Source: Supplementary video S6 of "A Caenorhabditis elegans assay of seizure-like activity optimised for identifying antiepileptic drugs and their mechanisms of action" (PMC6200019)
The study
The authors place C. elegans mutants in liquid droplets containing the convulsant pentylenetetrazol (PTZ), score seizure-like movements by eye, and test the drug ethosuximide and its proposed target, the T-type calcium channel encoded by cca-1.

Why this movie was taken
It documents the behaviour of the cca-1(ad1650) null single mutant in PTZ, as a comparison for unc-49 (GABA-A receptor) and double mutants. One adult worm is seen in a single transmitted-light view under a stereomicroscope, with no fluorescent marker. The standard assay is 7 mg/ml PTZ for 15 min in buffered saline, then 30 s of scoring; a head bob is one extension and retraction of the front (pharyngeal) region along the body axis. No clock or scale bar; frame interval not stated.

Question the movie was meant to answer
How does a worm lacking the CCA-1 channel move in PTZ, and does it show seizure-like movements?

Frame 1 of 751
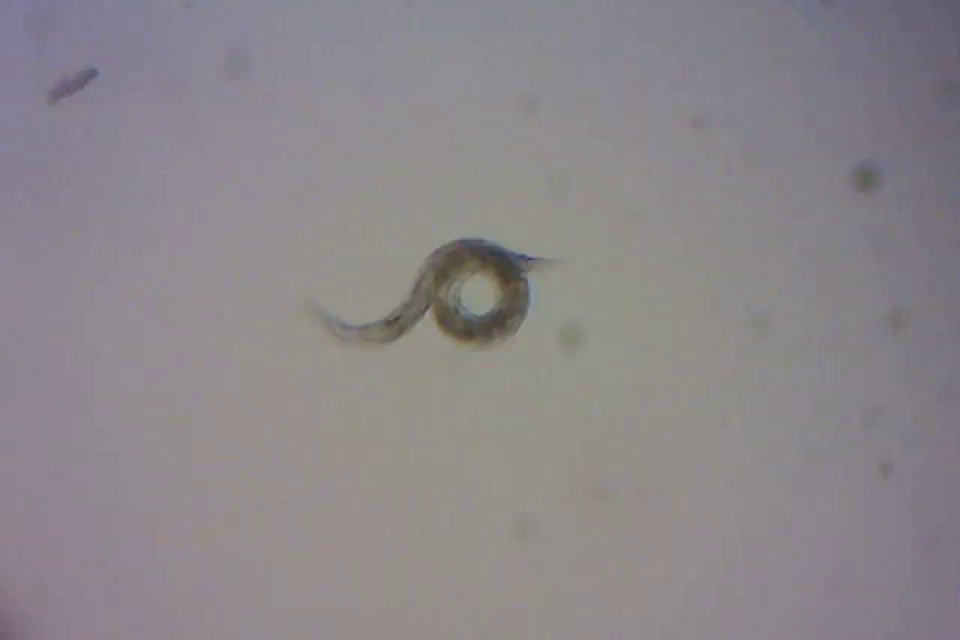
The system is the locomotor circuit of an adult nematode in liquid. Cholinergic motor neurons contract body-wall muscle on one side, while GABA released by D-type motor neurons acts on UNC-49 receptors to relax the opposite side, so swimming normally consists of alternating dorsal and ventral bends. PTZ antagonises GABA-A receptors in vertebrates; here it challenges the balance between excitation and inhibition. This worm, probably a cca-1 null, would lack the T-type calcium channel, which opens near resting potential and helps excitable cells fire, but should still have UNC-49. The test is whether it keeps bending or shows head bobs, repeated extensions and retractions of the pharyngeal region along the body axis.

The worm is now strongly coiled: its darker midbody, holding the gut and gonad, closes into a tight loop, and one thin end, probably the tail, projects past it. Muscle along the loop must be shortened on the inner side and stretched on the outer, so equal dorsal and ventral contraction does not dominate there. The paler free end, probably the head, curves the opposite way, so the bias is not one-sided along the whole body. One posture cannot separate a passing deep swimming bend from a sustained coil, nor reveal head bobs.

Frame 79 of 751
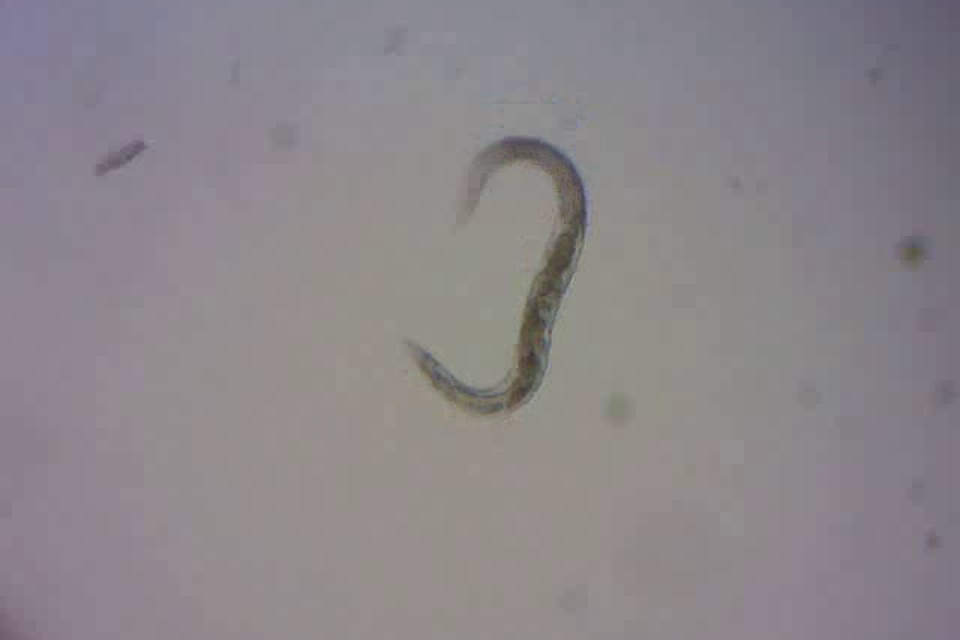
The motor circuit can release the coil and bend the body to the other side, but it does so slowly. The tail loop stays closed for about 40 frames, over a second and a half if the movie spans the 30 s scoring period, and then opens into a deep bend close to the tail that is still held now. Meanwhile the head bends far over one way, swings across at about frame 60 and hooks the opposite way, while its earlier bend moves into the midbody and flattens. Bends passing backward from this end fit forward swimming. Its pale first sixth, ending sharply where the dark gut starts, looks like the pharyngeal region, whereas the other end carries a thin transparent spike, like a tail. The coil is therefore a slowly released deep bend, not a permanent lock.

Reversing sides probably means that cholinergic drive passed from one muscle side to the other, with GABA release still helping to relax the opposing side. The long-held tail bend suggests that this handover is slower at the rear. If the genotype and drug are as supposed, neither CCA-1 loss nor PTZ has abolished bending. The head swings sideways, with no clear extension and retraction along the body axis, so nothing here qualifies as a head bob.

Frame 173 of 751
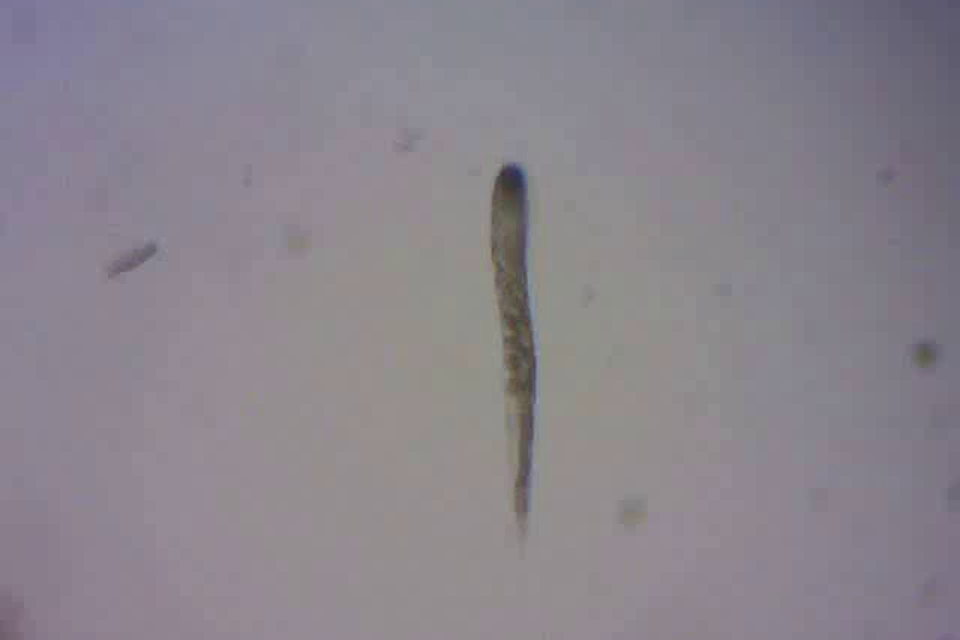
The motor circuit first holds a deep C, then switches to brisk alternation, so PTZ, if present as in the standard assay, has not locked this worm into a one-sided coil or paralysed it. The C lasts about 20 frames with head and tail bent the same way. The head then flips to the opposite side at about frame 101 and keeps alternating, with bends to that side repeating every 24 to 30 frames, roughly one cycle per second if the movie spans 30 s. The long-held tail bend is released at last as new bends travel into the rear half. Such alternation fits cholinergic excitation with GABA-assisted relaxation, but postures alone do not test either transmitter or show what CCA-1 contributes.

The shortened outlines, around frame 147 and again now, are probably not convulsive contractions. Each time the anterior ends in a blunt, dark bend, as expected if the worm rolled so that its head bends along the line of view. The outline is about a quarter shorter while the midbody keeps its width, whereas symmetric muscle contraction should thicken the body. A small contraction cannot be excluded, but a hidden head is not evidence of a head bob, and no clear axial extension and retraction appears elsewhere.

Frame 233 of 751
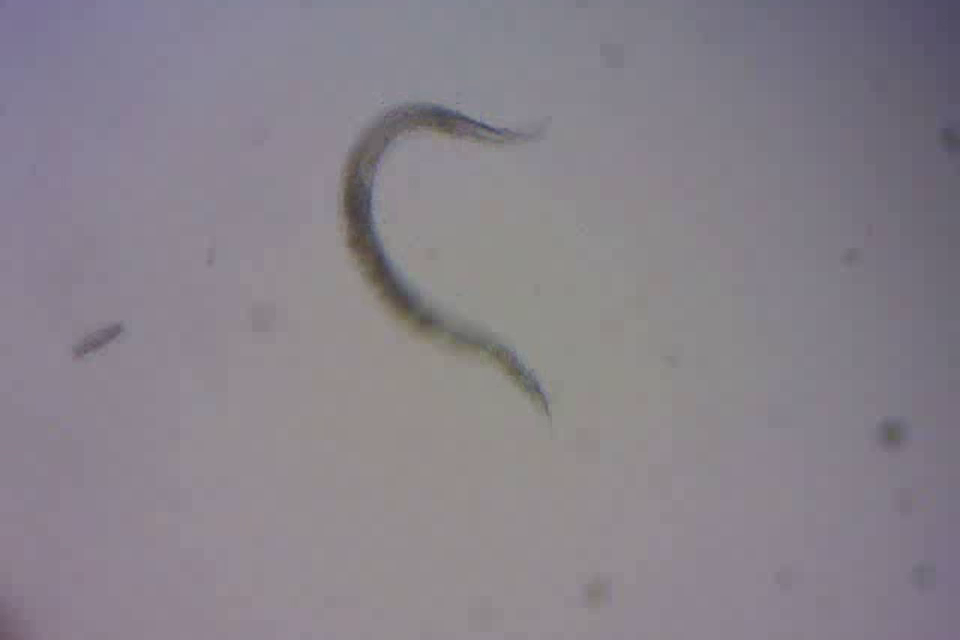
The motor circuit is producing travelling swimming bends, the clearest sign so far that dorsoventral alternation works in this worm. A deep C reverses to the opposite side; that second bend then shifts into the rear half while the head starts a new one. Bends reach the midbody about 4 frames after the anterior and the rear about 10 frames after it, so waves pass along the whole body, and same-side head bends are about 29 frames apart. This head-to-tail order fits forward swimming. It probably reflects cholinergic excitation passing backward along the body, coordinated partly by stretch feedback, with GABA-assisted relaxation opposite, though none of these is measured here.

Before this, the head is hidden behind a blunt dark bend, reappears, is hidden again about 10 frames later and reappears, as expected if it keeps beating toward and away from the viewer. The animal may simply have rolled, or made the left-right head bends that some wild-type worms mix into swimming (PMC12593005). When the outline shortens the second time the midbody does not widen, so an axial bob is unlikely, although it cannot be fully excluded. The head otherwise swings sideways. In another study, wild-type worms showed no convulsions in PTZ (PMC7443342), so swimming alone would not reveal what CCA-1 does.

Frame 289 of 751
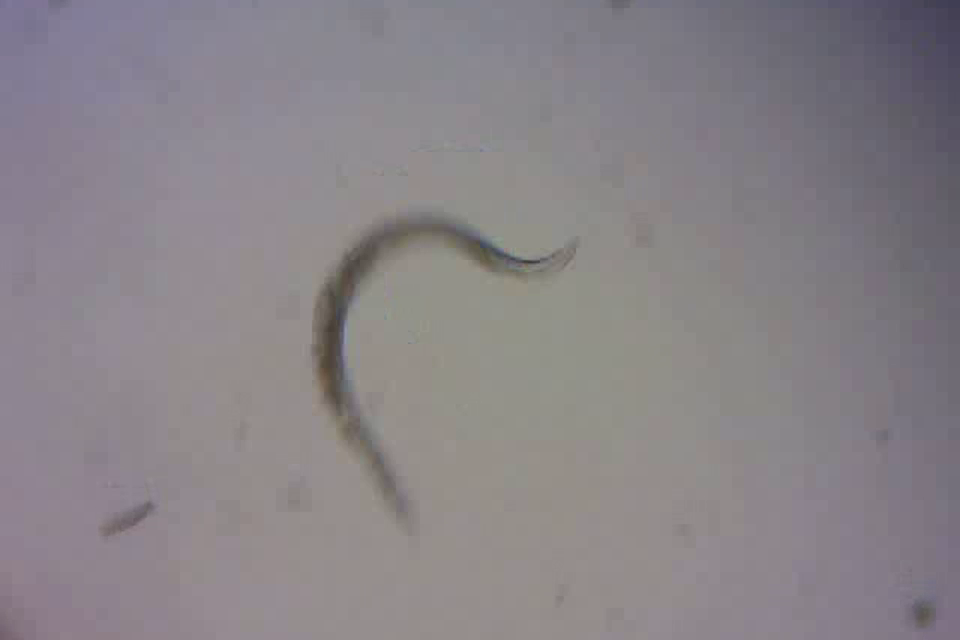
The motor circuit has settled into a repeating swimming rhythm. The worm forms nearly the same C three times, each time passing through a deep bend to the opposite side and then a fresh bend at the head. That fresh bend moves into the midbody while the head tip starts to counter-curve, so successive waves run backward along the body, at first as far as the tail. This regularity suggests that excitation and relaxation still alternate between dorsal and ventral muscle, although neither transmitter is measured.

The C recurs about every 28 frames, with no faster beats between. If the movie spans the 30 s scoring period, that is roughly one full cycle per second, slower than often reported for healthy swimmers. PTZ, CCA-1 loss or assay conditions could explain such slowing, and only matched controls would separate them.

The anterior swings sideways without obvious axial shortening and re-extension, so there is still no clear head bob or sustained convulsion.

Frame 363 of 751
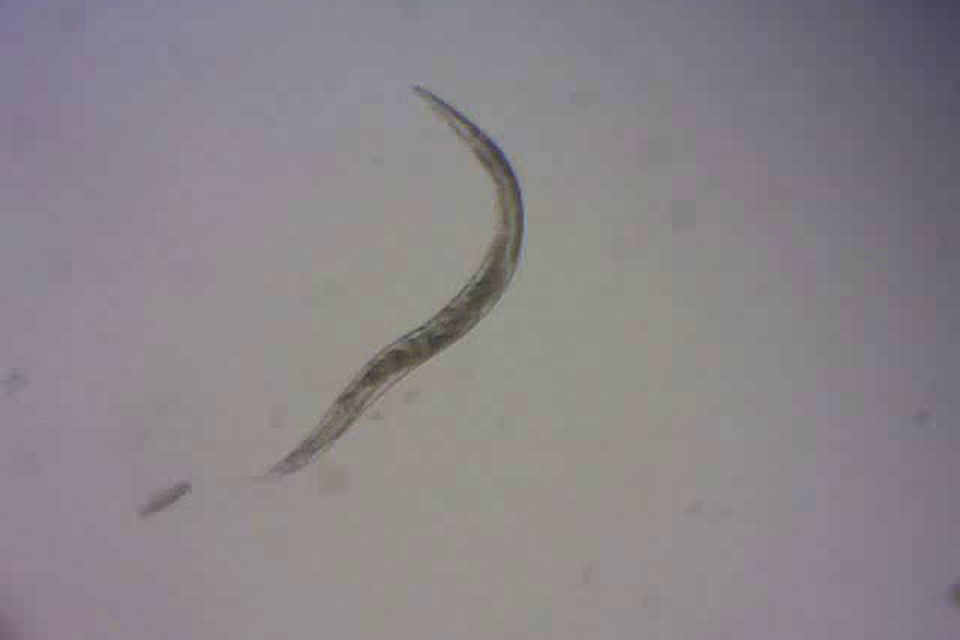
The motor circuit still alternates sides, but it hesitates, and its waves no longer reach the tail. The head makes a deep hook, the body flips to a shallow C, and that C is held for about 16 frames with only the head tip flexing. The head then starts a bend the other way, holds it half-formed for another 15 frames or so, and finally completes a deep hook that slides toward the midbody as the head unrolls. No quick cycle hides in these holds; they are real pauses. The two deep hooks are about 52 frames apart, so the roughly 28-frame cycle is not a steady rate.

Each bend still travels from head to midbody but fades there, while the rear third keeps almost the same slight counter-curve throughout. Forward drive therefore reaches the anterior muscle, but its coupling to the rear, or relaxation of rear muscle, has probably weakened. In other work, PTZ-treated mutants that head-bob combine repetitive anterior movement with a paralysed posterior (PMC7443342), so the still rear could be a partial PTZ effect; reduced excitability without CCA-1 or ordinary variation could also produce it. The moving part here swings sideways in large bends, without repeated axial extension and retraction, so this is not scorable as a head bob.

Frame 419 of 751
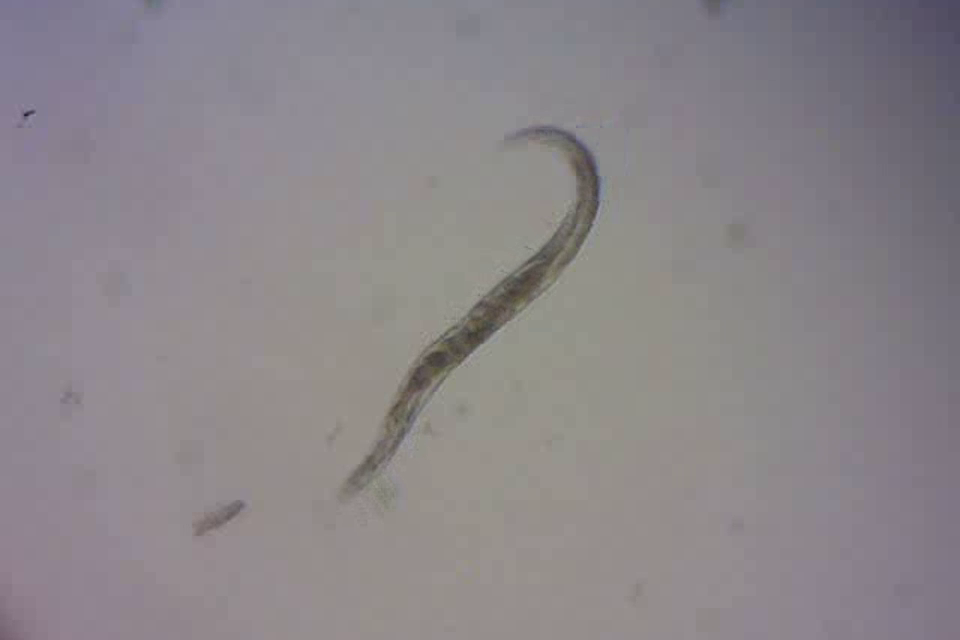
The motor circuit completes nearly one swimming cycle at a slow, uneven pace, still confined to the front of the body. The head throws a bend to the opposite side, which deepens over about 20 frames and spreads into the midbody while the rear keeps its slight counter-curve. The anterior body then unfolds quickly, blurring as it sweeps across. The head tip hooks back toward the original side, changes little for several frames, then curls into a deep hook. About 70 frames separate this hook from the last on the same side, with no faster beat between, supporting the view that the 28-frame rhythm was temporary.

Slow build-up followed by rapid reversal resembles a switching oscillator; in other work, bending and unbending take unequal parts of each cycle, and a relaxation-oscillator model accounts for this (PMC8560089). Here, excitation probably switches sides in the head circuit first and then passes backward as far as the midbody. The slow timing could reflect PTZ, CCA-1 loss or ordinary variation.

The sudden lengthening in outline comes from unbending, not axial extension, so no head bob or convulsion is evident.

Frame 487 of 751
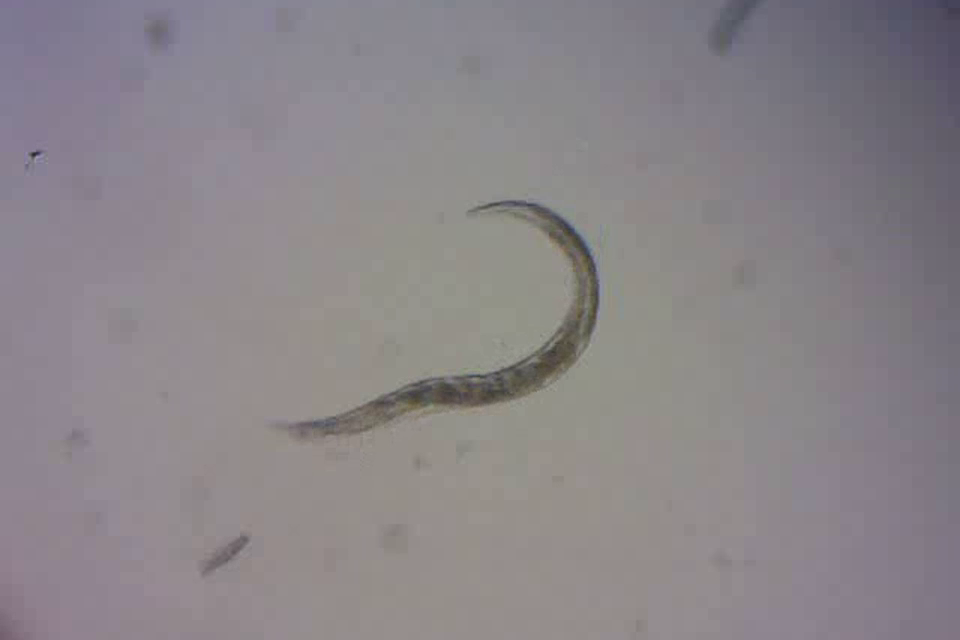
The motor circuit completes one clear two-sided cycle, then makes a partial stroke. The hook on one side deepens and slides toward the midbody; the body then straightens as the head tip flips over, and a deep opposite bend follows before the original hook returns about 43 frames after its predecessor. Next the body opens without an opposite bend and recurls on the same side into a broader C. No reversal occurs in between, so excitation was probably withdrawn and restored to one side before the other took over.

The still rear now stands out as much as the active front: bends flatten before the last third of the body, which keeps its slight counter-curve through every stroke. Anatomy supports the active end being the head. Its first sixth is pale and ends sharply at the dark gut, as expected for the pharyngeal region, whereas the quiet end narrows abruptly to a thin transparent tail spike. The bends therefore run head to tail and fade, which fits an intact head oscillator with weak forward coupling behind it. PTZ, CCA-1 loss or simple idling could each produce that. The pharyngeal region swings sideways with the bend and shows no clear, repeated extension and retraction.

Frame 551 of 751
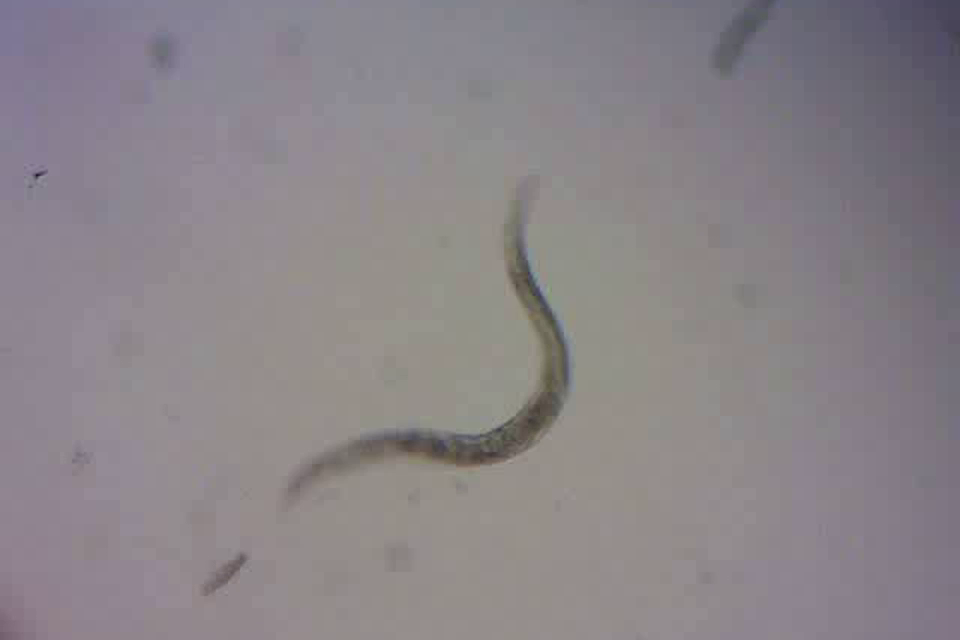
The motor circuit completes one full two-sided cycle without the partial stroke seen last time. The C opens, a deep bend to the opposite side forms at the head and moves into the midbody, and the original C then returns and opens in turn. About 51 frames separate the matching C postures, close to the earlier 52-frame spacing. If the movie spans 30 s, that is about one cycle every two seconds, slow beside healthy swimmers in other work. Impaired GABA transmission is known to slow swimming (PMC7986531), so PTZ is a plausible cause, but CCA-1 loss or assay conditions could also slow the oscillator.

As the C opens, its bend lies nearer the midbody while the head tip counter-curves, so excitation still spreads backward from the head, with relaxation opposite. This wave reaches a little further than recent ones: the rear, almost still until now, shifts its curve as the C opens, so it is not paralysed. The pharyngeal end swings sideways and blurs without visible repeated axial extension and retraction, so coordinated but slow bending, not head bobbing, remains the phenotype here.

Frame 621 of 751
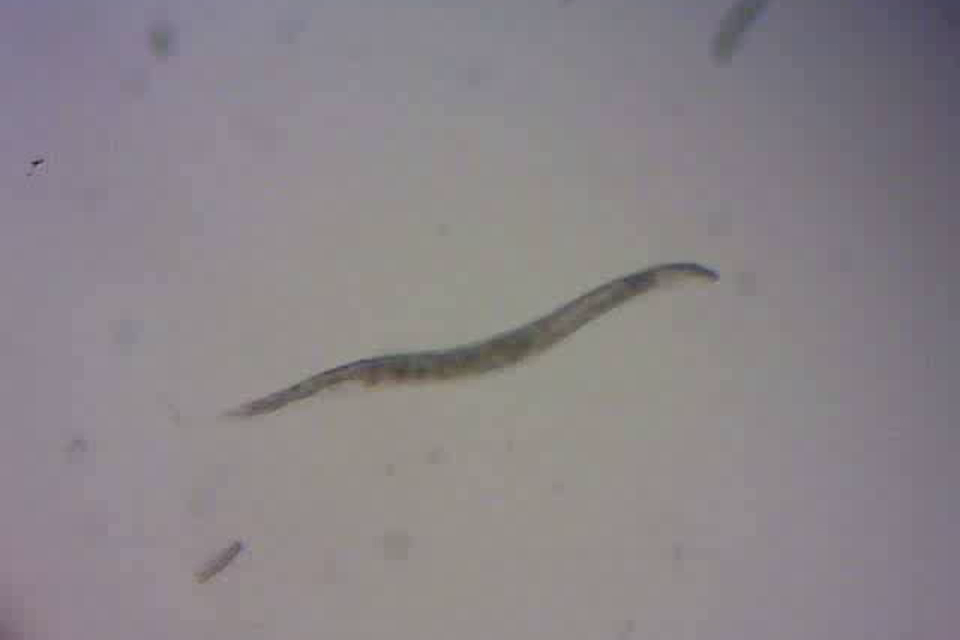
The motor circuit speeds up to about two swimming cycles, still alternating sides. The head hooks over, that bend moves into the midbody, an opposite bend follows, and the hook returns about 35 frames after the first; bends on the opposite side repeat after about 32 frames. If the movie spans 30 s, that is roughly three cycles every four seconds, so the 51-frame cycle was a slow spell, not a fixed limit. Neither PTZ nor CCA-1 loss, if both apply here, keeps the oscillator permanently at that slow pace.

As the hook gives way to an S, neighbouring regions contract on opposite sides, and each bend moves away from the head, as in forward swimming. The rear moves less than the front but bends slightly with each stroke.

Partway through, the anterior shortens into a blunt dark end and then reappears as a fold opening beside the body. As in the earlier roll, the head probably bent along the line of view, since the body hardly thickens. The nearly straight final posture comes from unbending, with no clear head bob.

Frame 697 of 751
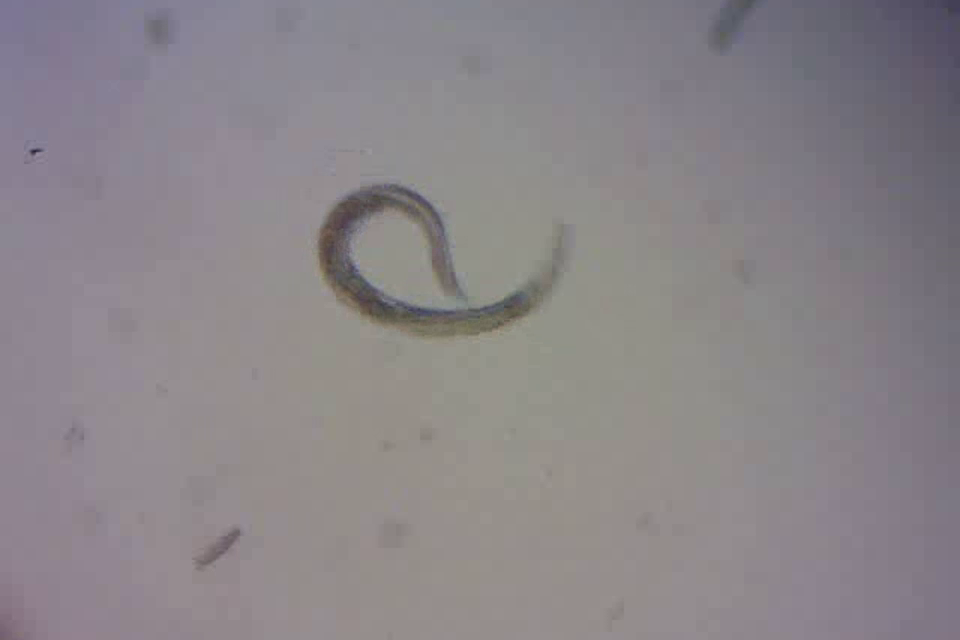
The motor circuit makes one strong reversal, stalls, and then switches the direction of its waves. The head curls over, partly along the line of view, so the outline shortens and ends in a blunt dark fold. The fold opens into a hairpin that moves slowly toward the midbody, then springs to the opposite side within about 6 frames, swinging the whole body round. The worm next holds nearly the same posture for about 13 frames, with only the head hook relaxing.

The tail, almost still for most of the movie, then curls, and its bend deepens and moves forward into the midbody until the body closes into a one-sided coil. A bend travelling from tail to head is the pattern of backward swimming, so the circuit has changed from forward to backward waves. In other work, the two directions are driven by different oscillators, with cholinergic A-type motor neurons sufficient to drive backward movement (PMC5780044); a handover to them is likely here but not observed. It also shows that rear muscle was able to contract, so its earlier stillness was not loss of muscle function.

The coil resembles the opening posture, but here the tail leads. The hairpin shortens the outline by folding, and the head shows no repeated axial extension and retraction, so there is still no clear head bob.

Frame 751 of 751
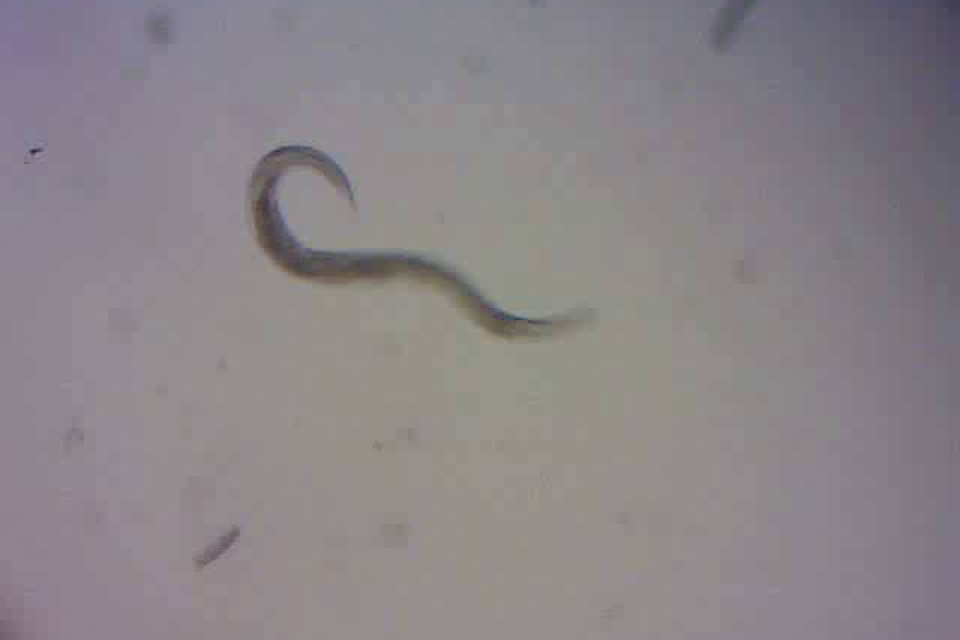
The motor circuit keeps sending waves from tail to head, so the coil was again transient. The coil opens as its bend travels forward into the head half, while the tail starts an opposite hook. That hook tightens into a closed loop for about 18 frames, then springs open within a few frames; its bend moves through the midbody and flattens as the tail hooks back to the first side. Anterior bends now follow rear bends by about 24 frames, the reverse of the order in forward swimming, which supports backward swimming driven from the rear. Slow tightening and fast release fit the switching oscillator suggested earlier, with excitation probably lingering on one side before relaxation.

Although the rear barely moved during the uneven forward swimming, it now makes the deepest bends, so its muscle and motor supply work when the backward circuit is engaged. The weakness probably lay in passing forward waves to the rear. The pale pharyngeal region is carried along and shows no visible axial bobbing while the tail loop is held. Overall, this worm swims unevenly in both directions, with deep coils but no clear seizure-like movement. Attributing that to CCA-1 loss or PTZ needs matched controls.

